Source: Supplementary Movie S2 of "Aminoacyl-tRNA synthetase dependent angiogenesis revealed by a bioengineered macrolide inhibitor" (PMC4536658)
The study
The authors use borrelidin, a macrolide that binds threonyl-tRNA synthetase (TARS), and its derivatives BC194 and BC220 to ask whether TARS has a role in blood vessel development, in cultured endothelial cells, chick membranes and zebrafish embryos.

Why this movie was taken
It is the drug-treated member of a pair; the other movie shows an embryo given only the DMSO carrier. A live Tg(flk1:dsRed) zebrafish embryo was dechorionated at about 15 somites and kept for 48 hours in 5 µM BC194 with 0.025% DMSO. The view is of the trunk, including the inter-segmental vessels (ISVs). Grey is the bright-field video, taken with a 20x objective. Red is dsRed in endothelial cells, but it is a single still fluorescence image laid over every bright-field frame, so the red cannot show movement or change; any motion has to be read in the grey. There is one panel. Frame interval, duration and scale are not stated, and no clock or scale bar is visible in the frames supplied.

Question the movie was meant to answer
What is blood flow like in the trunk vessels, especially the ISVs, of an embryo treated with BC194?

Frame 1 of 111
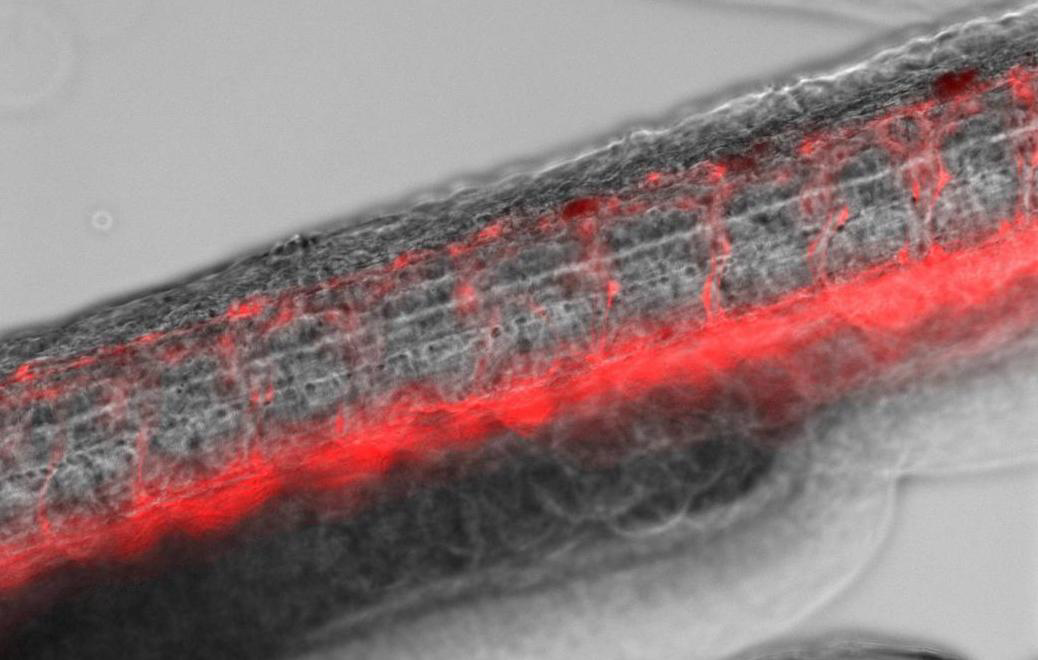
In the zebrafish trunk, the heart drives blood tailward through the dorsal aorta and back through the cardinal vein. The ISVs branch from these axial vessels and run between the somites to the dorsal longitudinal anastomotic vessel (DLAV). In untreated embryos, VEGF-guided tip cells lead ISV sprouts up from the aorta. The sprouts join dorsally, open lumens and normally carry red cells well before this age, roughly 2.5 to 3 days at standard temperature. TARS charges tRNA with threonine and has also been linked to angiogenic signalling. BC194 binds TARS, so the embryo tests whether vessels built under that block can carry blood.

Here the endothelium has formed a strong axial tract above the yolk extension, where flk1:dsRed merges aorta and vein into one broad band. The ISVs are present at segmental spacing but look thin and uneven. Several have signal from the axial vessels to the dorsal side, while in the close-up one bright segment fades about halfway up, and the dorsal signal is patchy rather than a continuous DLAV. This suggests stalled or incompletely connected sprouts, though vessel stretches out of focus could look similar. The muscle segments remain orderly, which argues against wholesale trunk breakdown. One frame cannot show flow; moving blood cells must be sought in the bright-field.

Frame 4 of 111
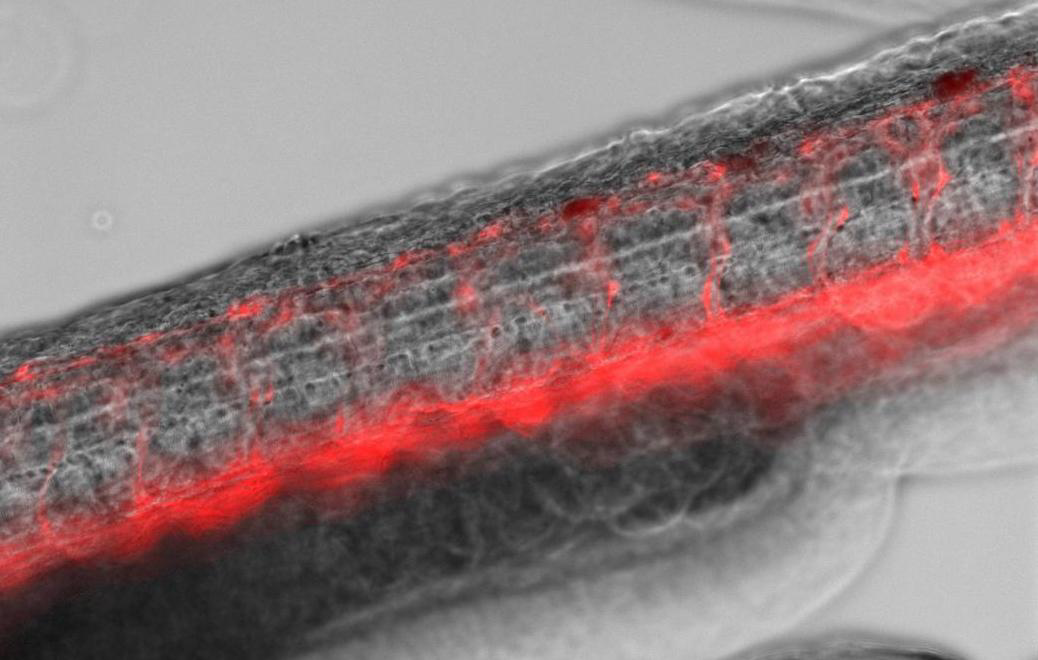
Blood is already passing through some ISVs. Near the tail, two dsRed lines that look like paired vessels are probably the walls of one forked ISV: dark red cells move between them from the dorsal fork down toward the axial vessels. That is the direction of a vein. In the tailmost ISV in view a cell lies high up, near the DLAV, so that vessel is also open to cells. A cell out of focus and blurred into a ring climbs along the lower part of the full-length ISV, two positions ahead of the forked one, so it lies at a different depth from that vessel's sharp dsRed edges. Far forward, above the yolk extension, a cell slides headward in the DLAV.

The mottling in the ventral part of the axial tract shifts mainly toward the head, as cardinal-vein blood should. Lumens and connections have therefore formed in at least part of this trunk despite BC194. The half-height ISV between the full-length and forked ones shows no sharply focused cell, and four frames cannot say whether it is closed.

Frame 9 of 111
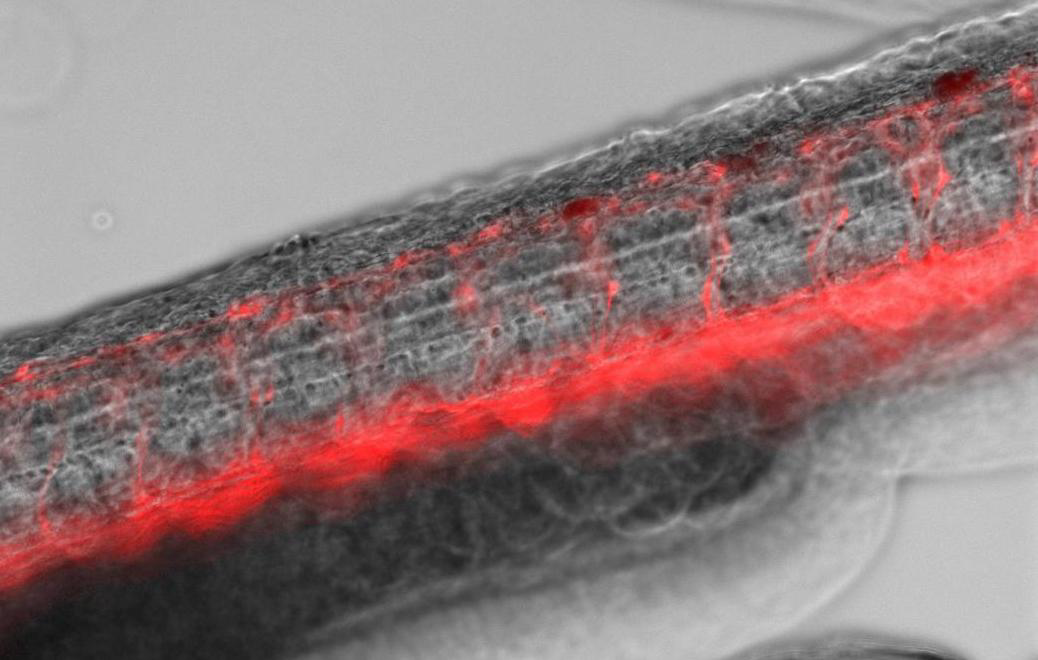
A working ISV circuit shows itself near the tail. Out-of-focus red cells climb past the half-height ISV and sharpen as they reach the dorsal side. Others already there move tailward along the DLAV, and the forked ISV carries a drawn-out cluster of cells down toward the axial vessels. The climbing stream behaves as an artery and the forked ISV as a vein. In normal embryos each ISV ends as one or the other, often alternating along a side (PMC6737902), so this layout is not itself abnormal.

The rings are blurred while the half-height segment's dsRed edges are sharp, so the cells probably run at another depth, perhaps in the opposite-side ISV of the same segment. The dark specks at that segment's tip and at the fork keep their places and are probably pigment or tissue granules, not blood. The cluster descends slowly, which suggests crowding or low driving pressure in the upper part of the forked ISV.

The axial tract's ventral mottling continues to shift headward, although only slightly between these frames, as venous return would. The fin-fold notch marks the probable vent.

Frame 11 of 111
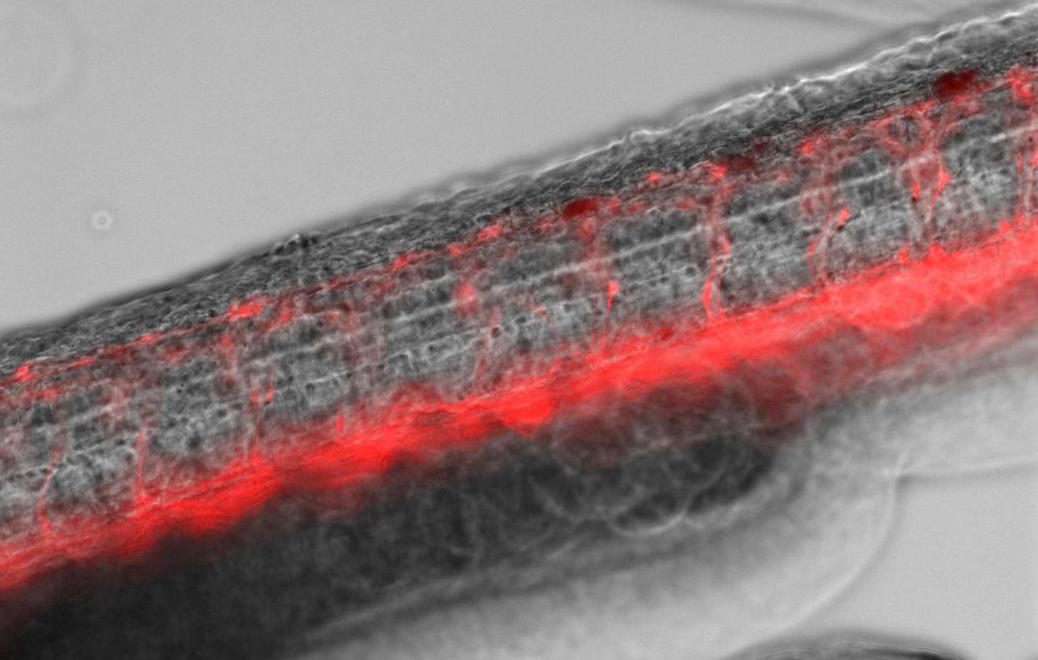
The circuit keeps running: the slow cluster in the forked ISV speeds up as it descends toward the axial vessels, while a new red cell shoots up the lower half of the tailmost ISV. These two neighbours therefore carry blood in opposite directions, one arterial and one venous, joined by the DLAV. Blurred cells beside the half-height ISV reach the dorsal side, and another arrives at the top of the full-length ISV's position.

In the ventral axial tract behind the yolk extension the mottling shifts headward, so the pale oblique streak there is probably the edge of blood passing in the vein, although the streak alone gives no speed.

The sharp half-height segment still shows no focused cell between its dsRed edges, and the speck at its tip stays put. It may be a blind or unlumenised sprout, or its own cells may be hard to see where blurred cells from another depth cross it. A local defect in one vessel would fit a partial effect of BC194, but this is only a guess.

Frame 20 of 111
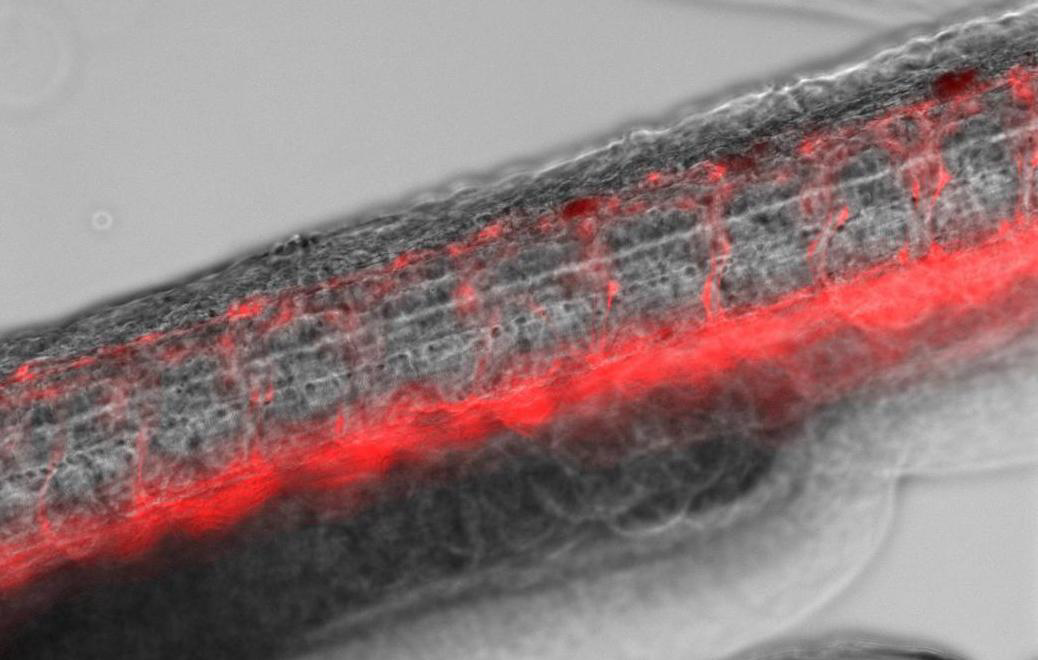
ISV flow is intermittent. The forked ISV runs almost empty after its cluster drains, then cells enter its dorsal end again near the close of this interval. Meanwhile the tailmost ISV lifts cells dorsally: each rises quickly through the lower half, then slows as it nears the DLAV. Slowing there could reflect a narrow or crowded junction with the DLAV.

A blurred cell lingers near the base of the full-length ISV's position before climbing, and a cell that reached its top slips headward along the DLAV. The next ISV toward the head carries cells back down, so it works as a vein and completes a second circuit.

The half-height ISV's sharp segment and the specks at its tip and at the fork do not change. The ventral axial mottling moves headward overall, with the faint curved edge marking a boundary beside the moving blood. Gaps between cells of this length mean that an apparently empty ISV, viewed briefly, cannot be called closed.

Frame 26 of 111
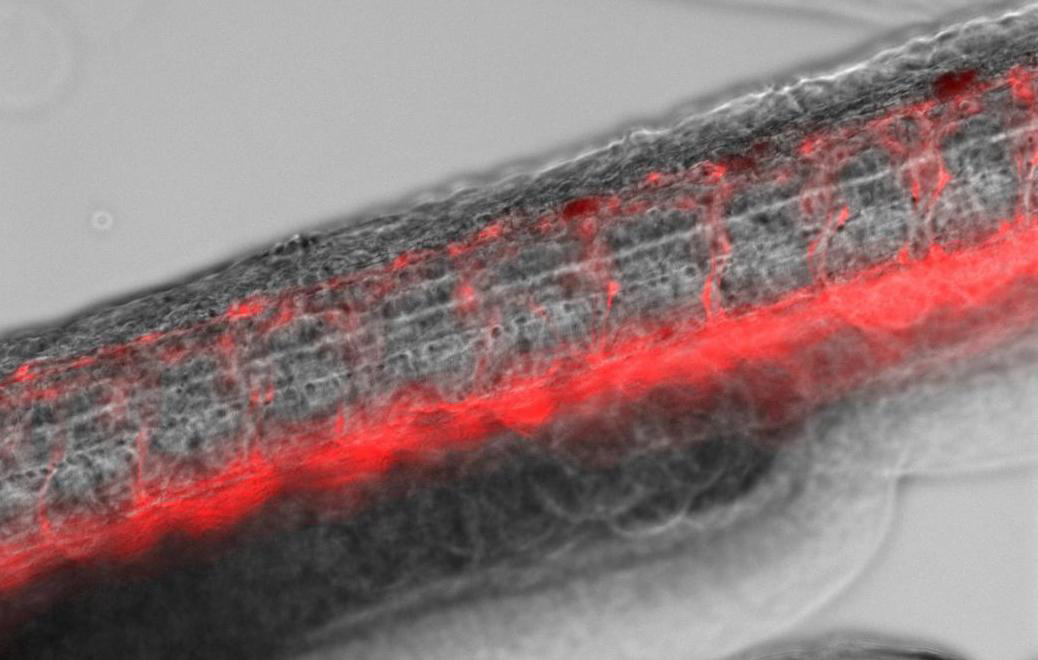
Blood flow picks up in several ISVs. A train of red cells fills the forked ISV and descends toward the vein, while a fast cell climbs the tailmost ISV. Blurred cells rise along the half-height and full-length positions; the latter's cell enters the DLAV and turns headward. Farther forward, above the yolk extension, cells also start up two more ISVs, one of them near the front of the view. The surge spans vessels on different circuits, so a shared cause such as more cells arriving in the aorta is plausible, though chance clustering would look similar.

The full-length ISV's sharp dsRed edges reach most of the way dorsally, and its position is evidently perfused, whether in that vessel or in a partner at another depth. The DLAV must likewise be open along the stretches that cells cross, despite its patchy dsRed.

The sharp half-height segment remains without focused cells. The axial tract's ventral blood continues headward.

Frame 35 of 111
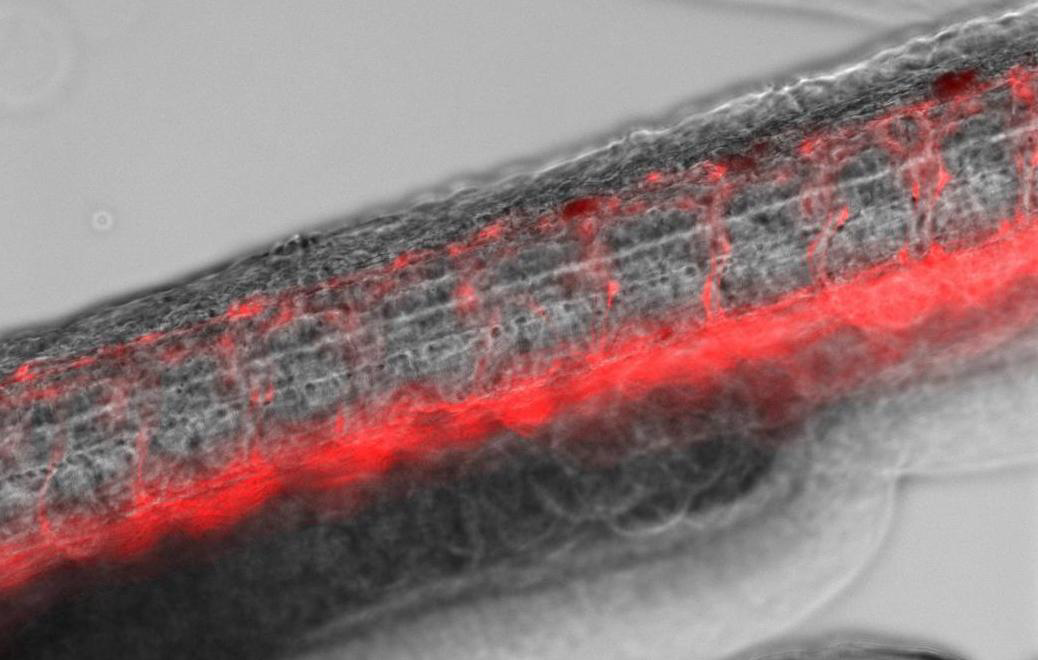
The forked ISV now carries its densest traffic so far, a close train of red cells descending into the axial vein. It is fed from both sides: cells come tailward along the DLAV from the half-height position and headward from the tailmost ISV. Two inflows into one outlet would explain why this vessel is crowded while others carry single cells, and its lumen is broad enough to pass them.

The ring-like endothelial outline at its dorsal side is therefore part of a connected route: cells pass along the DLAV at its ventral edge and enter the fork, with no sign of circling inside the ring.

Near the front of the view one cell climbs an ISV, reaches the DLAV and turns headward. In another ISV above the yolk extension a cell reaches the DLAV but moves tailward. Flow in each DLAV stretch thus follows the local arrangement of arterial and venous ISVs rather than one body direction.

Venous blood in the ventral axial tract continues toward the head.

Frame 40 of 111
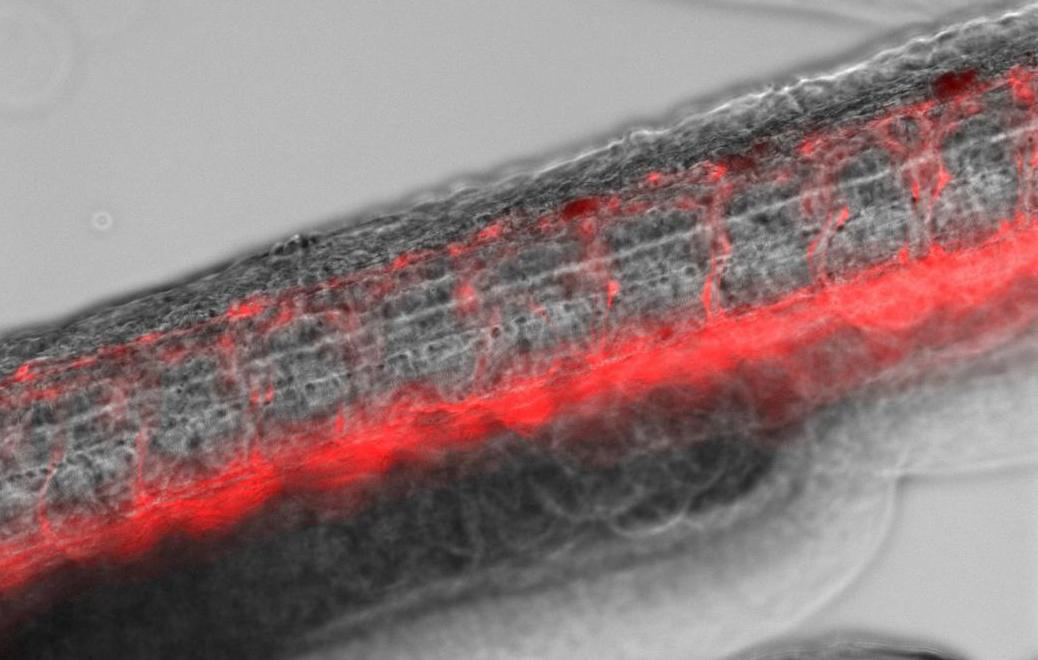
The forked ISV drains: the last cells of its train leave for the vein and it stands almost empty by the end of the interval, while another cell starts up the tailmost ISV. Flow comes in bursts, so the vessel can look unperfused only a few frames after being full.

Elsewhere single cells continue. One enters the DLAV from the top of the full-length position and moves headward, and others descend the next ISV toward the head. Far forward a cell slides headward in the DLAV at a nearly steady pace. Cells still enter the DLAV above the half-height segment and travel tailward, so the supply to the forked ISV is thinned rather than cut off.

The specks at the half-height tip and at the fork remain fixed, as expected of pigment or granules, and the dorsal ring again shows no circulating cell. In the ventral axial tract blood moves headward, which argues against stopped circulation.

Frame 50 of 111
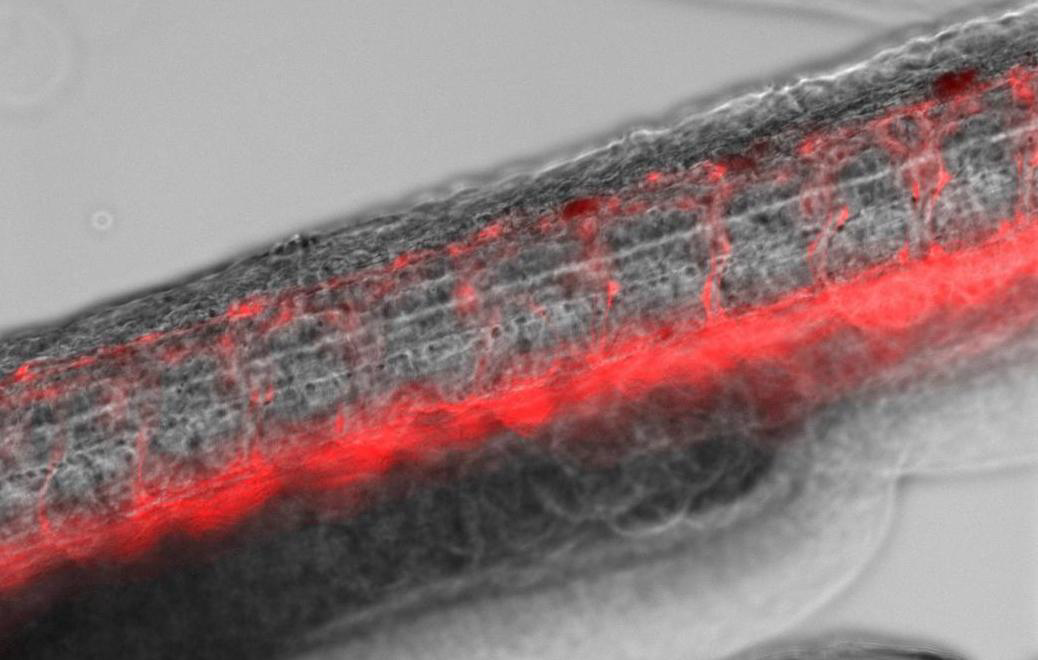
The forked ISV refills, and red cells again descend through it in close succession. They arrive from the DLAV on both sides: the tailmost ISV sends another cell dorsally, and cells that climbed past the half-height segment continue tailward. The ISV ahead of the full-length one also carries cells down, after a slow cluster gathers near its dorsal end.

The main contrast is now between neighbouring ISVs rather than between flow and none. Some carry repeated trains, some only rare cells, and one dsRed segment, the half-height one, shows none in focus. BC194 may have left some vessels narrow or poorly connected, but normal embryos also share blood unequally among ISVs and cells tend to follow the faster branch at a junction.

In other embryos flow helps hold new ISV connections open (PMC8977097), so vessels carrying little could be at risk of closing. Nothing here shows that happening. The axial vein's texture keeps moving headward.

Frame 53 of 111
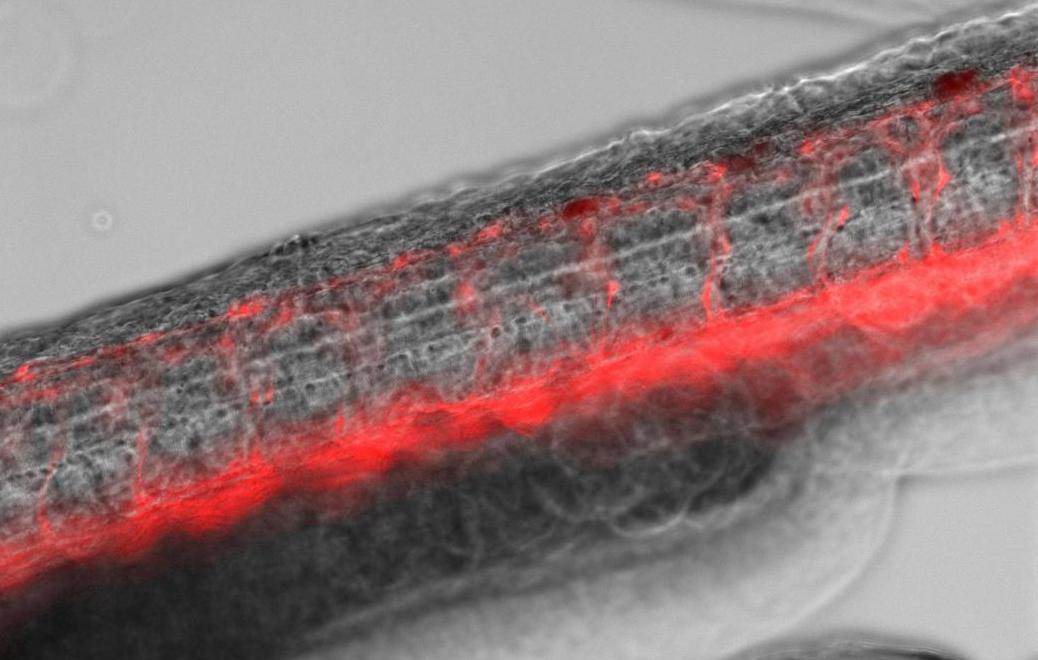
Red cells descend the forked ISV as a compact, drawn-out group, stretched along the vessel as cells are when they follow one another through a narrow lumen. A cell climbs the tailmost ISV at the start of the interval. Blurred cells appear low at the half-height position and begin to rise there, larger in outline than the sharp cells in the DLAV because they lie away from the focal plane.

None of them follows the pale space between the half-height segment's sharp dsRed edges, so that segment is still not visibly perfused. The blurred stream beside it means that the body segment itself does receive arterial blood, perhaps through the opposite-side ISV.

The dense dsRed over the aorta and vein makes single cells hard to follow there. Even so, red cells rising from the axial tract in some ISVs and returning to it in another show that the heart is driving blood through it.

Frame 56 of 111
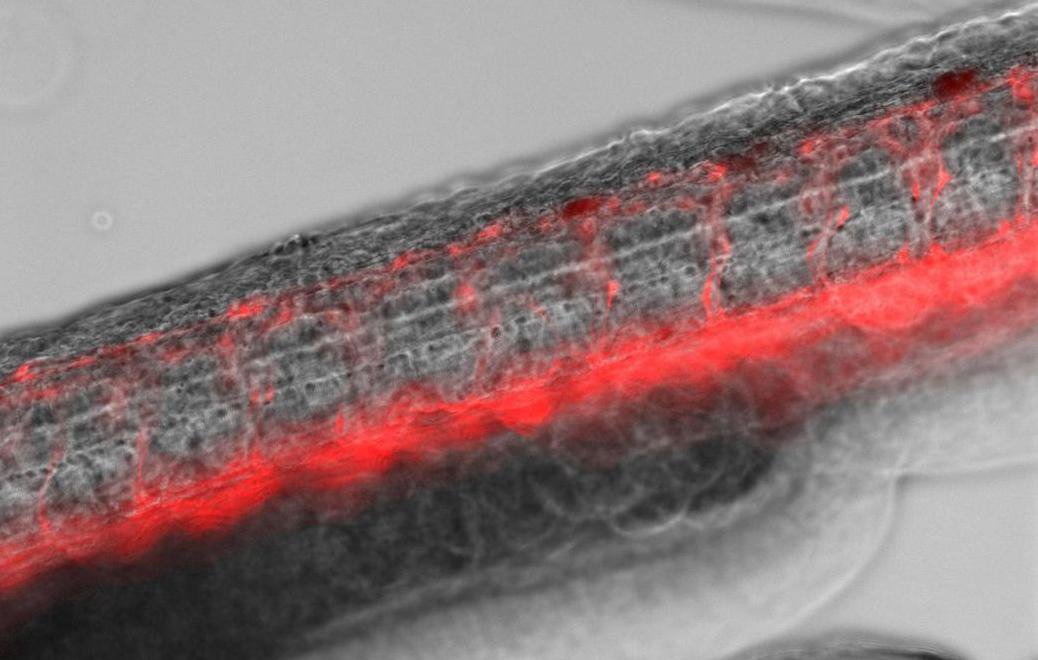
Two ISV circuits keep exchanging blood: blurred red cells climb the half-height position toward the DLAV, while separate cells pass down the forked ISV and into the vein. The spacing between descending cells has opened up, so the earlier crowding reflected how many cells arrived rather than a fixed obstruction.

The muscle segments remain orderly while the ISVs look thin, uneven and unequally perfused. A severe, general block of threonine charging should starve protein synthesis in every tissue, muscle included. Preserved segments fit vessels being more sensitive. BC194 binds TARS's threonine site far more weakly than borrelidin does yet keeps its anti-angiogenic action (PMC11088916), which fits a role for TARS beyond charging tRNA. A partial translation defect could still affect sprouting vessels most, and this movie cannot separate the two. Since blood does pass, any vascular effect here is partial.

